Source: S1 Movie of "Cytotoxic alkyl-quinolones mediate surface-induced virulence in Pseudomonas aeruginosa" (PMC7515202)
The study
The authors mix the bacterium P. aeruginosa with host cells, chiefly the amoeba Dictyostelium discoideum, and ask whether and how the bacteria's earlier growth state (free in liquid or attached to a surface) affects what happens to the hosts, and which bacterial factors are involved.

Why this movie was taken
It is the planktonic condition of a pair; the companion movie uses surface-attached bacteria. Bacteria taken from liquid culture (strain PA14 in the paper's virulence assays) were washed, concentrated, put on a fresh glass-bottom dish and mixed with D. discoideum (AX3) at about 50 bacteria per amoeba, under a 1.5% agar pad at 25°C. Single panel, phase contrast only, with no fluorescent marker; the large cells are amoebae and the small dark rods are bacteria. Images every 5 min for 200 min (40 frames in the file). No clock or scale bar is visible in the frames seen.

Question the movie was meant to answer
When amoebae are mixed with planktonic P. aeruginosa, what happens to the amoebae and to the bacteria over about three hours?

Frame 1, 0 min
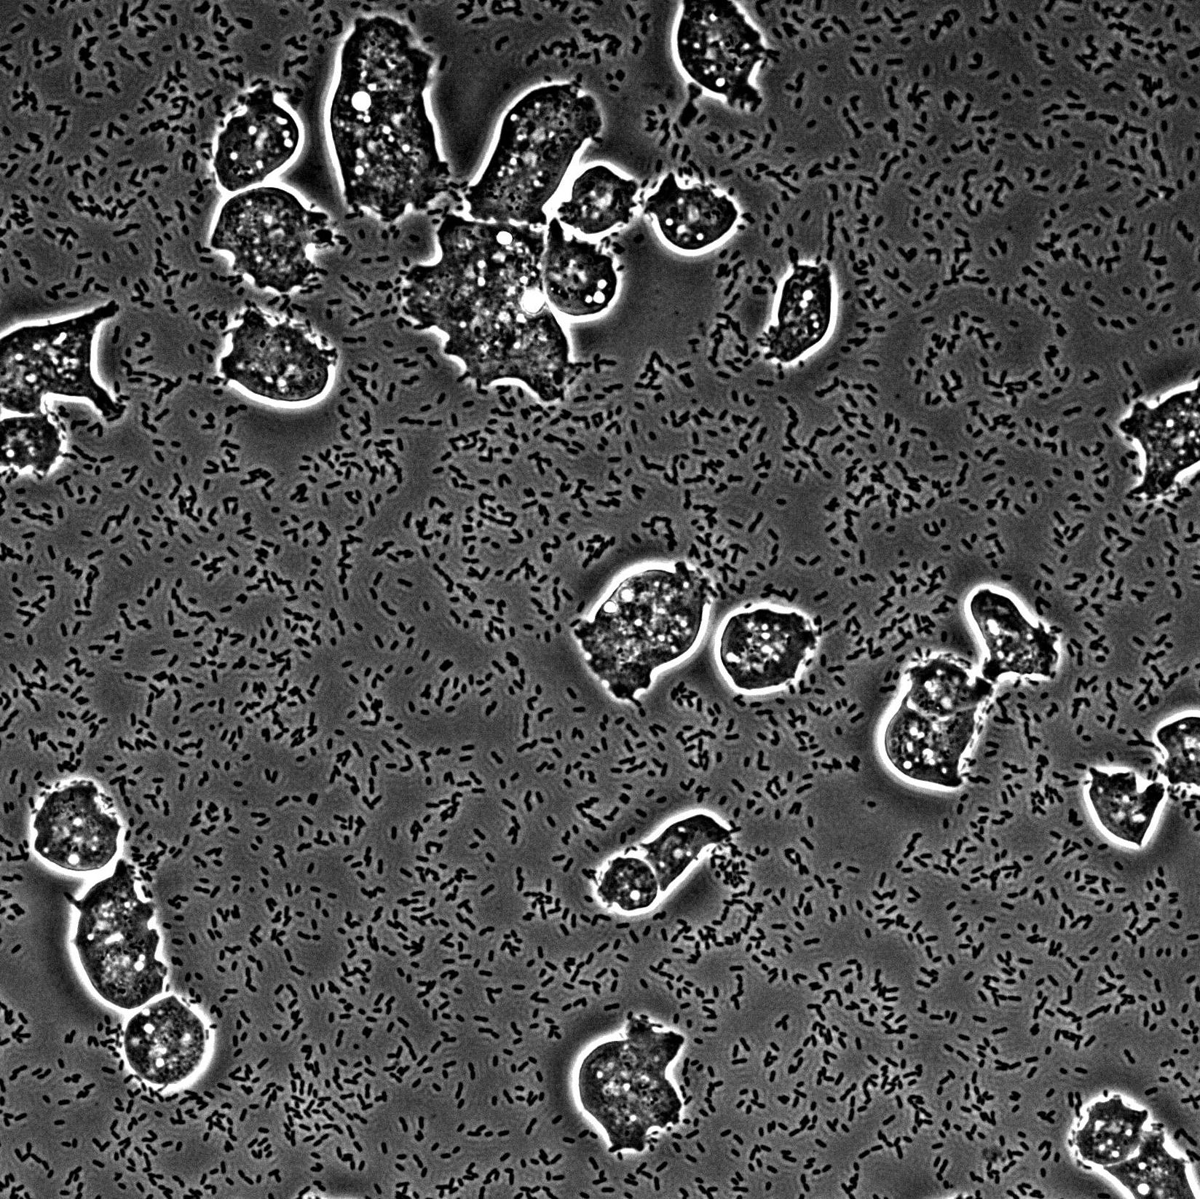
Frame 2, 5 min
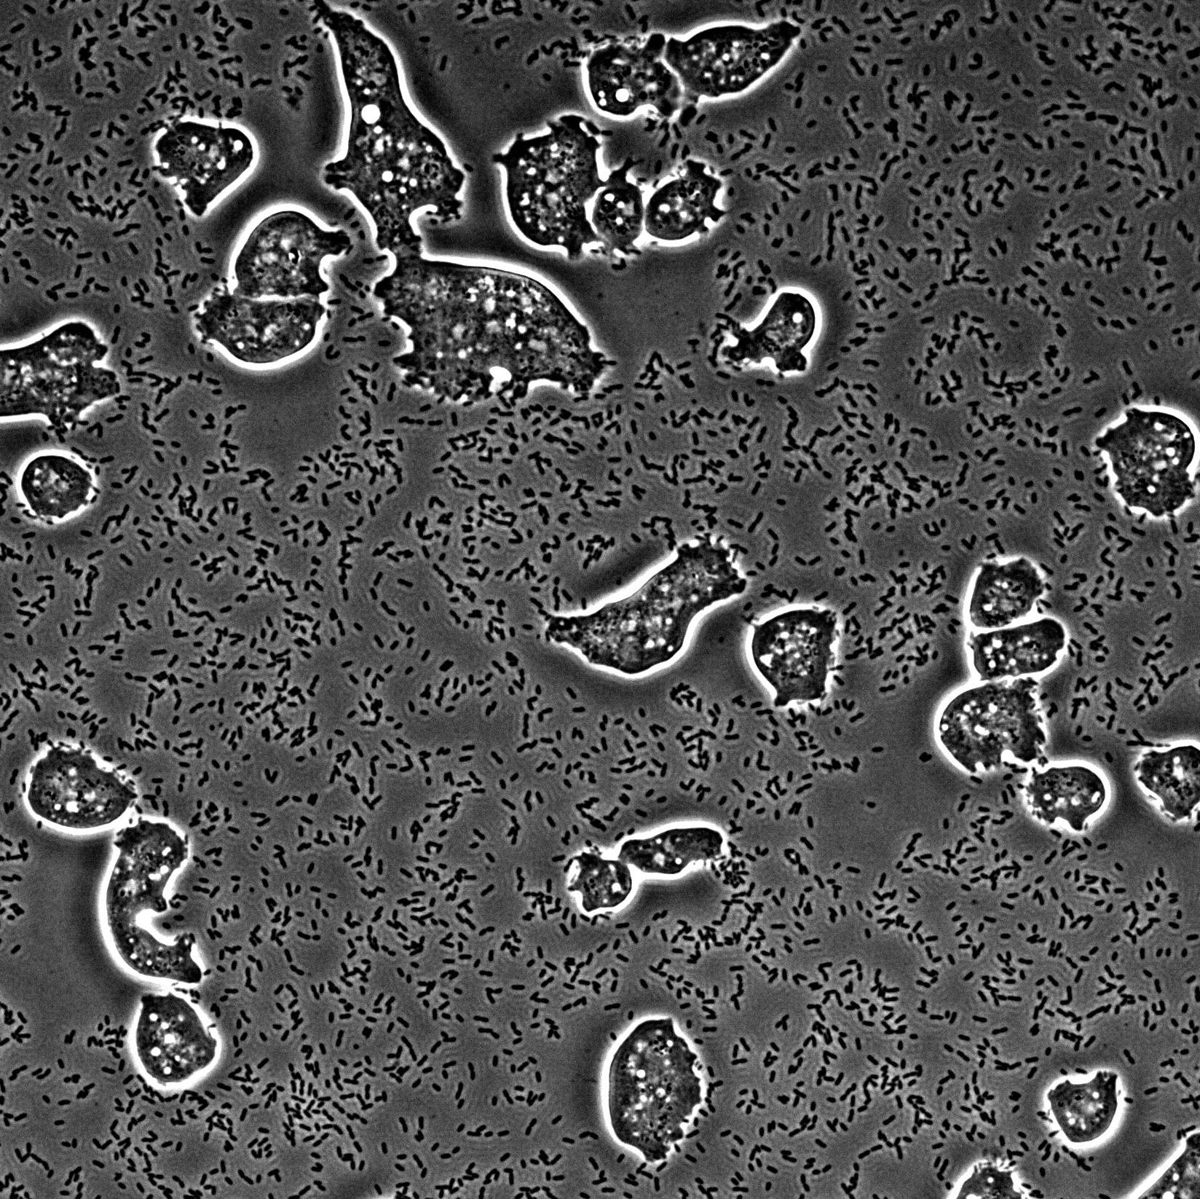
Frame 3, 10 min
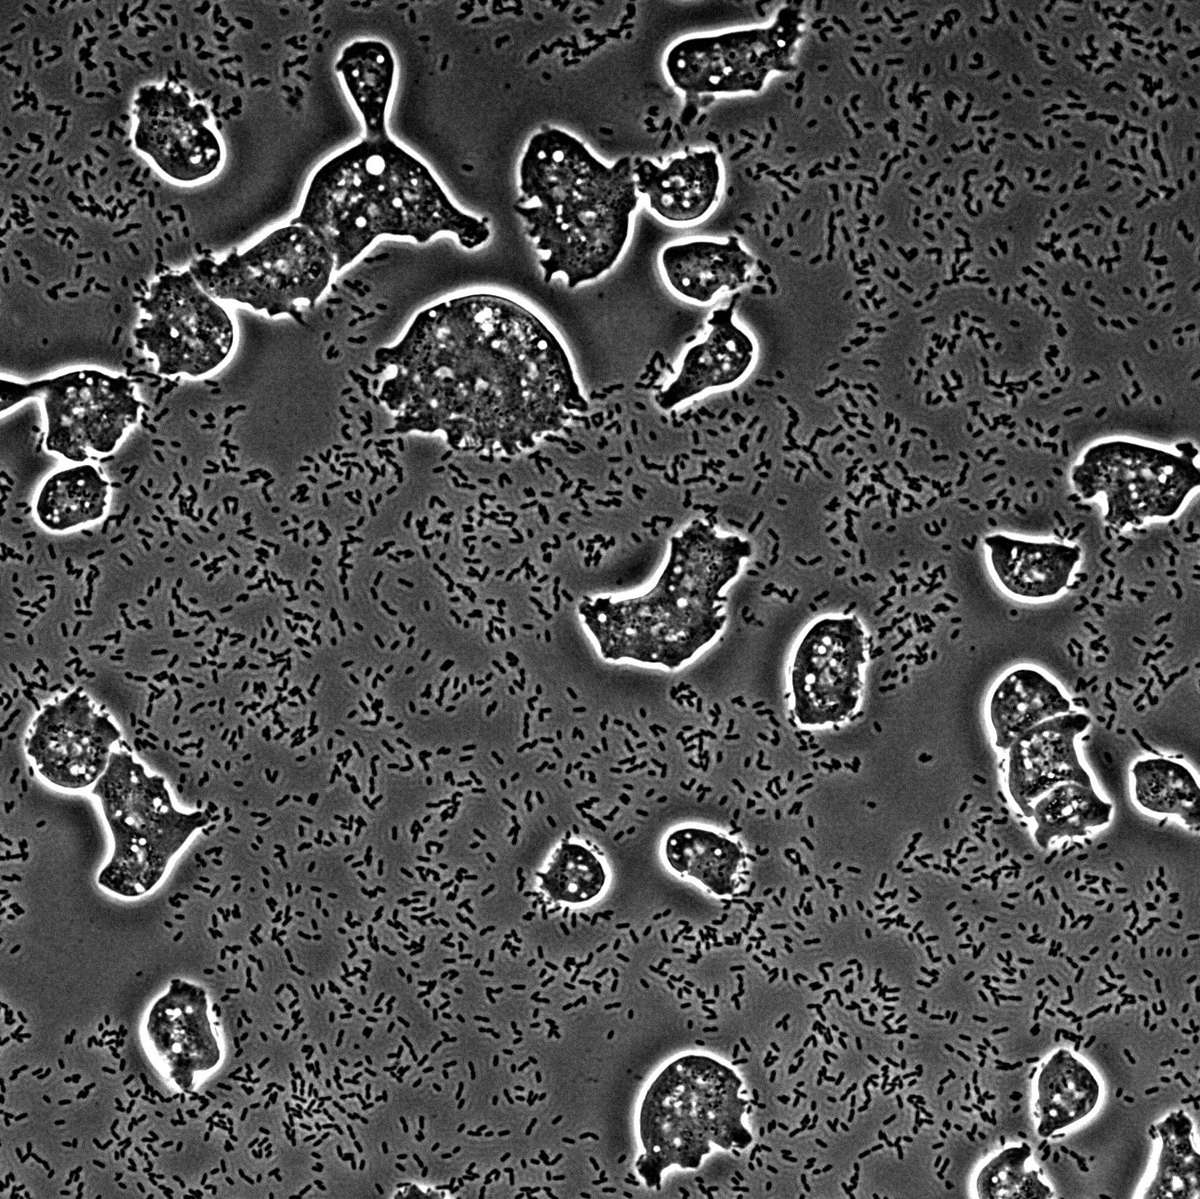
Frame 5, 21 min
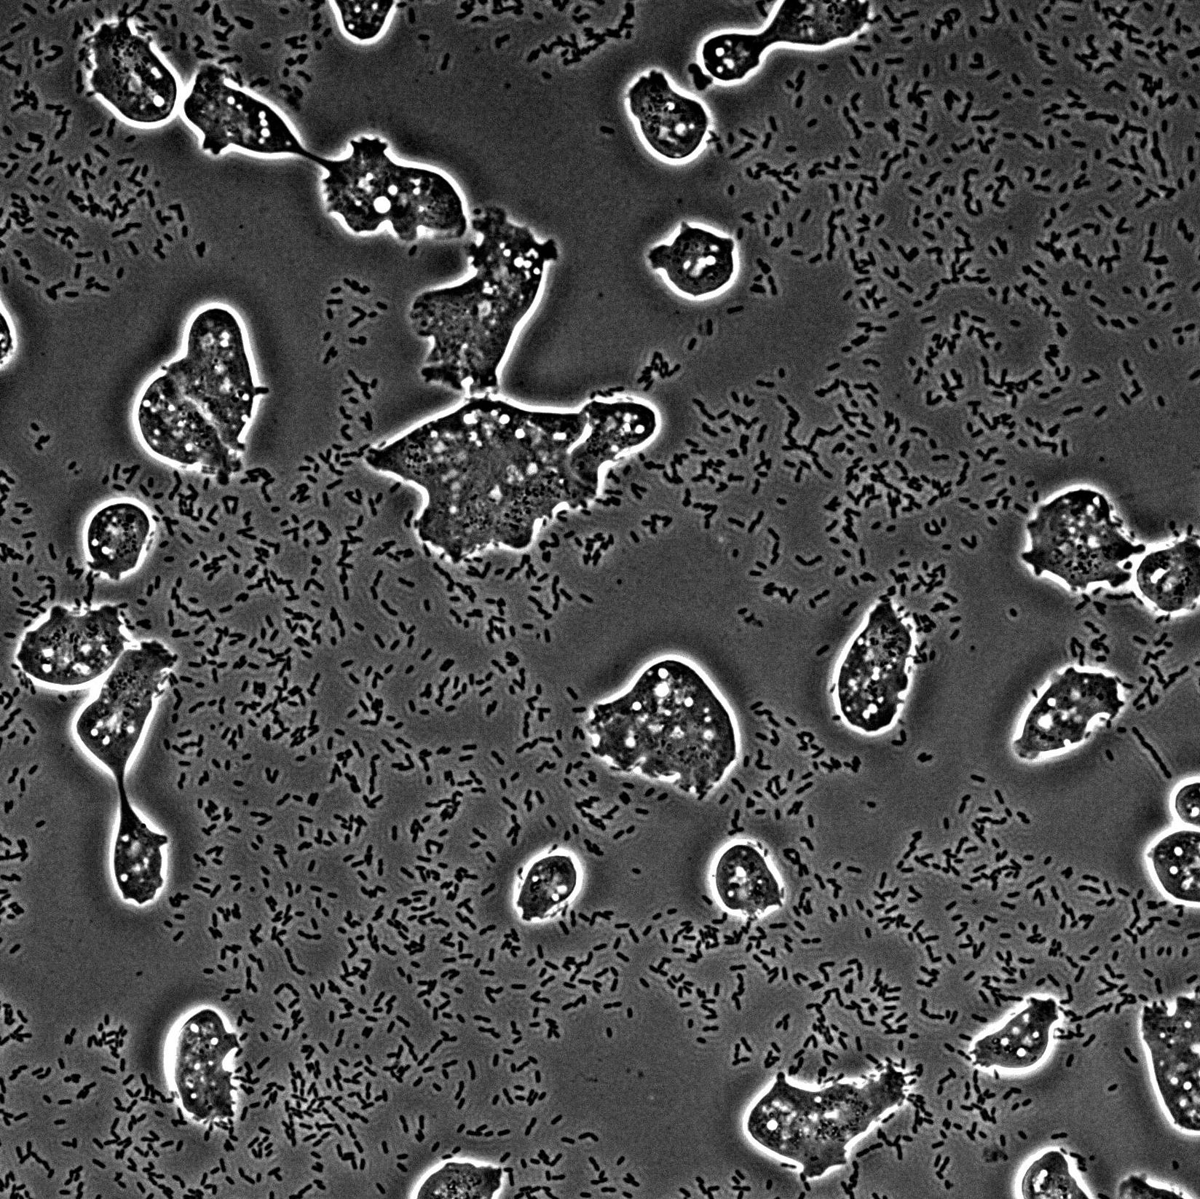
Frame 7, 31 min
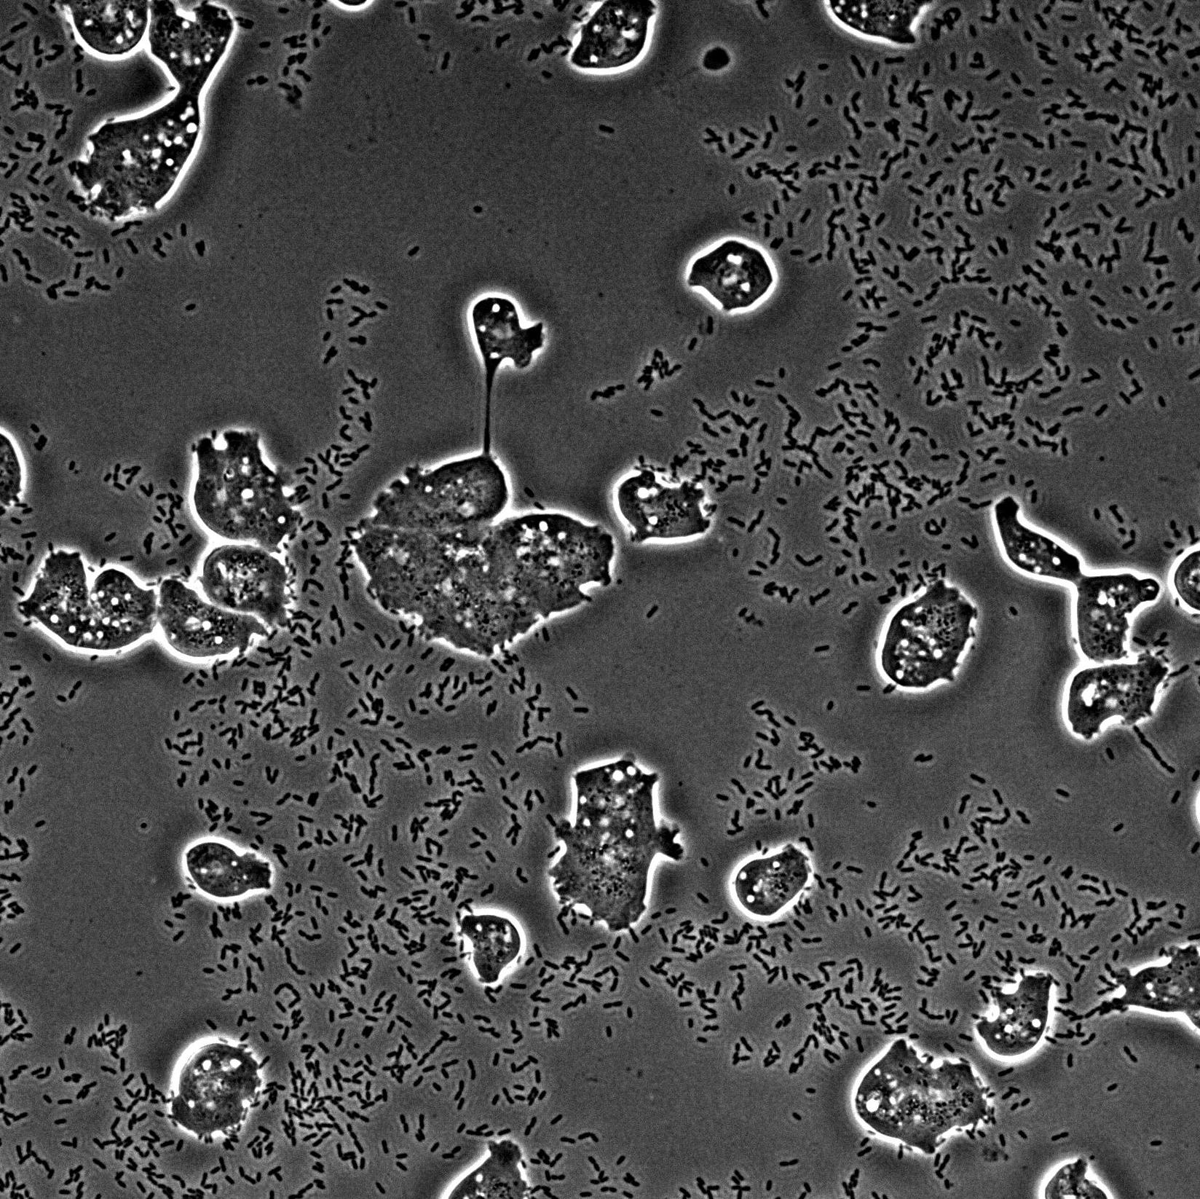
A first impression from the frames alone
Rods become surface-resident for hours, yet no killing appears. Frames show rods pinned at fixed sites from the start, growing there, and amoebae still moving and dividing at 200 min. Established: surface attachment induces P. aeruginosa virulence in other work. Inference: resting on glass under agar for up to three hours was not enough for visible killing here. Induction may need longer, a preparation step, cell density, or active adhesion and pili, or grazing may remove bacteria before they reach a harmful number. This separates being on a surface from being virulent and is not explained by the planktonic label alone.

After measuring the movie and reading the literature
Pinned planktonic bacteria stay harmless while being eaten
In one movie, bacteria grown in liquid and then trapped flat between glass and agar killed none of the roughly 55 amoebae in view after 200 minutes, but the amoebae ate about four fifths of them, so the movie tests whether lying on a surface makes them dangerous only for about the first 100 minutes.

The deciding experiment, ageing planktonic rods under the pad without grazing and then adding amoebae at matched numbers, cannot be done from these files, and toxin was not measured in the movie. What follows rests on one planktonic and one attached movie.

The observation holds. Rods sit at fixed sites from the first frame (tile correlation 0.90-0.96 to frame 21, 67 to 27 tiles, null about 0.12); after frame 28 too few clear tiles remain to measure. Growth in place is slow and threshold-dependent (x0.99 to x1.37 in about 128 min). I count 0 ghosts among about 55 amoebae at 200 min and 0 of about 45 at 149 min, by shape alone. Amoeba turnover rises from 0.43 to 0.60, while in the attached movie it is 0.23 in the first window and 0.11-0.12 later, with more than 20 ghost areas at the end.

The interpretation is only partly supported, and the support depends on time. Rods fall by 79-86%. At 46-98 min about 35-75 rods per amoeba remain, overlapping the attached movie's starting ratio of about 40-60, yet motility is unchanged. That favours the reader: up to about 100 min of lying on glass did not visibly arm these bacteria. By 149 min the ratio is about 14-26, and by 200 min about 6-14. The paper shows that even pre-attached wild type kills under 2% at 25:1 in 5 h, so late survival carries little information, although a dense old patch was eaten without local harm. These ratios use eye-counted amoebae and bracketed rod masks.

The paper covers most of this. Planktonic cells after 1.5 h under a pad read below 0.1 uM HHQ against 2.4 uM for attached cells; planktonic wild type kills about 2%, but about 60% when pqsABCDE is constitutive; and the authors link the high ratios needed to rapid phagocytosis. The biosensor strain was delta-pqsH, and whether amoebae were present is unclear from the text. Nearest other work opened, PMC7064766, ties activation to late exponential growth. The paper's 'completely clears' is slightly strong: about 340-770 rods remain in view.

One contrast is not described in what I read: the harmless rods are more fixed than the attached ones, which jostle until about frame 18 and freeze from about frame 27. Host slowing precedes the freeze, and liquid-film thickness is the simpler cause, so this is a weak lead.

Verdict: observation confirmed; residence without visible killing supported to about 100 min, untested after about 150 min; mechanism untested; largely in the source paper.

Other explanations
(a) Passive residence is insufficient for the whole 200 min (the reader's reading): about 35%. For: matched-ratio window to about 100 min; dense old patch eaten with 0 ghosts. Against: not testable after about 150 min. (b) Induction occurred late but rods were too few: about 30%, not excluded. (c) Cooler, slower growth delays quorum-linked induction (attached cells had 1 h at 37 C; movie at 25 C): about 25% contributing. For: slow growth here; PMC7064766 places activation in late exponential phase. Against: growth estimate is threshold-dependent. (d) Washing selects an adherent subpopulation: about 20% contributing, untested. (e) Sample geometry differs between the two movies (rods flat and pinned v partly on end and jostling): likely cause of the mobility difference (about 80%); effect on killing unknown. (f) Imaging artefact: rejected. These overlap and do not sum to 1.

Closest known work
Nearest: PMC7515202 (source, opened): same assay, same no-kill result, AQ reading after 1.5 h under a pad, and a ratio threshold. PMC7064766 (opened, passages): planktonic and attached cells from one dish under agar with amoebae; planktonic are low-virulence, attached activate in late exponential phase; varies growth before the pad, not time under it. PMC6739362 (opened, passages): lasR about 2-fold up after 1.5 h of attachment; expression only. PMC4250119 and PMC4475988: tried, not in the open collection, so an ageing control there is not excluded. PMC12552656 (abstract only): planktonic cells need priming in flies. Left as new: only the frame-by-frame rods-per-amoeba account of when this movie can and cannot test residence, and the pinned-versus-jostling contrast (one movie each).

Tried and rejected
My first version said aged and abundant rods never coexist; the ratios in a check contradict this for about 46-100 min, so it is narrowed to after about 150 min. It also said the biosensor test had no amoebae; a check does not support that, so it is withdrawn. Masks in checks missed amoebae and were not used for motility. Rod doubling time abandoned; the 'lines' box in a check was misplaced. Lower starting ratio as the reason for survival: rejected. Low local density: rejected for one patch. Drift as the source of S2 rod motion: rejected after local alignment; S2 has a 6-8 px jump at frames 36-37. Literature searches found no pad-ageing test.

